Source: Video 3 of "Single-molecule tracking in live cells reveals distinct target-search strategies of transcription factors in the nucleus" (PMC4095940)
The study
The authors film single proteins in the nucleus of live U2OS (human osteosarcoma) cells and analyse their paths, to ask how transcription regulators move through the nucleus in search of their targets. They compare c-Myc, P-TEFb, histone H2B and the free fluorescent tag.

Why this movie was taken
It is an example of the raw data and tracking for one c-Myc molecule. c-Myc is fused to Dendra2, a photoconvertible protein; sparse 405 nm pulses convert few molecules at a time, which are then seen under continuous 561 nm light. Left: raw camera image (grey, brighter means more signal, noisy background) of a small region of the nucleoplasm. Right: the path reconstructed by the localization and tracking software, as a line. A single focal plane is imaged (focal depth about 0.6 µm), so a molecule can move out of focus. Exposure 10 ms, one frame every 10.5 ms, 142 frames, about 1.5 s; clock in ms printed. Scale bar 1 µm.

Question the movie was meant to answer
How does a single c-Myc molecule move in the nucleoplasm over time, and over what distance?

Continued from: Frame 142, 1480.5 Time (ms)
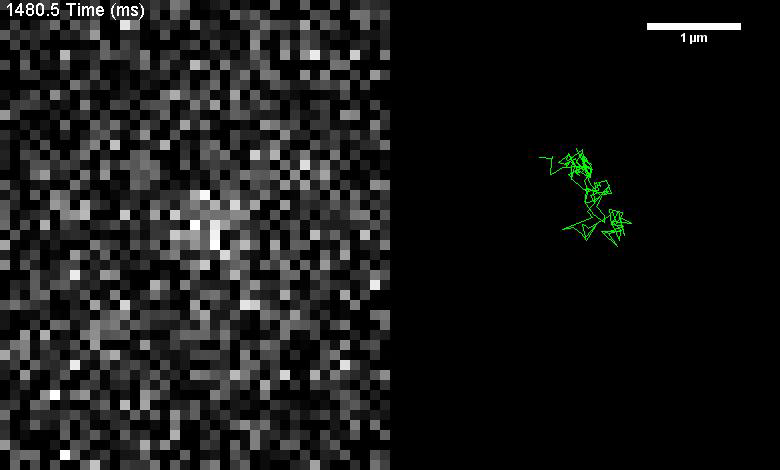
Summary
C-Myc pairs with Max to bind E-box DNA, and must reach its sites through chromatin-crowded nucleoplasm. Sparse photoconversion shows one molecule, visible from 94.5 ms to the end at 1480.5 ms. It first took small, uneven steps, then stayed within about 0.1 µm from 168 to 241.5 ms before moving off. It criss-crossed a neighbouring patch near 346 ms, moved back by 399 ms, looped closer to its start to 514.5 ms, and returned to the first hold site, where it was held as tightly again from about 661 to 735 ms and lingered until about 871.5 ms. An outward excursion reached nearly 1 µm from the start at 934.5 ms, then reversed, and c-Myc lingered in and beside the second patch from 997.5 to about 1123.5 ms. It then shifted about 0.4 µm into new nucleoplasm, wandered loosely there, and spent the last quarter second in and around a third patch. The holds could reflect brief chromatin contacts, crowding or chance, and no binding partner or site was visible. Spot dimming repeatedly recovered, even after a near loss at 1417.5 ms, so c-Myc probably moved in depth without leaving for long.

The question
Partly answered. This molecule moved irregularly and slowly, at about 0.2 µm²/s, with apparent steps mostly around 0.05 to 0.15 µm that include localization error of about 0.03 to 0.05 µm per axis. It ended about 1.1 µm from its start after nearly 1.4 s, having reached at most about 1.25 µm. An H2B molecule filmed the same way stayed within about 0.3 µm for 0.6 s, and a fast c-Myc molecule covered about 2 µm in 0.3 s, so this one lies between bound and fast behaviour. The tight knot is clear at 283.5 ms, revisiting at 535.5 and 1092 ms, and the full range at 1480.5 ms. A steady random walk explains the net distance, the larger shifts and the number of revisits, but less easily the two tight holds and the turning back over 50 to 200 ms. True binding or confinement is not shown. In other work, c-Myc as a population moves much like a Brownian walker (PMC10212543) and largely explores the nucleus non-compactly (PMC8286828). One projected path, probably biased towards slow molecules by the thin focal slice, can neither confirm nor contradict that.

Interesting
1. c-Myc is held twice, at 168 to 241.5 ms and about 661 to 735 ms, as still as H2B and at projected positions less than 0.1 µm apart. Only a few per cent or fewer of simulated constant-rate walks near 0.2 µm²/s contain two holds this tight. Transient binding to nearby chromatin, twice, is a plausible cause, with moderate confidence in the holds and low confidence in binding, since these stretches were picked out afterwards. Fit many tracks with a state-switching model that includes localization error, then compare a DNA-binding or Max-pairing mutant.

2. c-Myc remains detectable for nearly 1.4 s. At 0.2 µm²/s, a molecule starting mid-slice would leave 0.6 µm in about 0.2 s on average. It may be hindered in depth or repeatedly return, or detection may extend deeper. I am confident of the persistence, not its cause. Three-dimensional tracking with a measured detection depth would tell.

3. c-Myc revisits two patches a few tenths of a micrometre apart, perhaps chromatin-bounded pockets or clustered weak sites. Confidence is low, because slow random walks seen in projection return to old ground about as often. Test turning angles across many tracks, and track c-Myc alongside super-resolved chromatin.

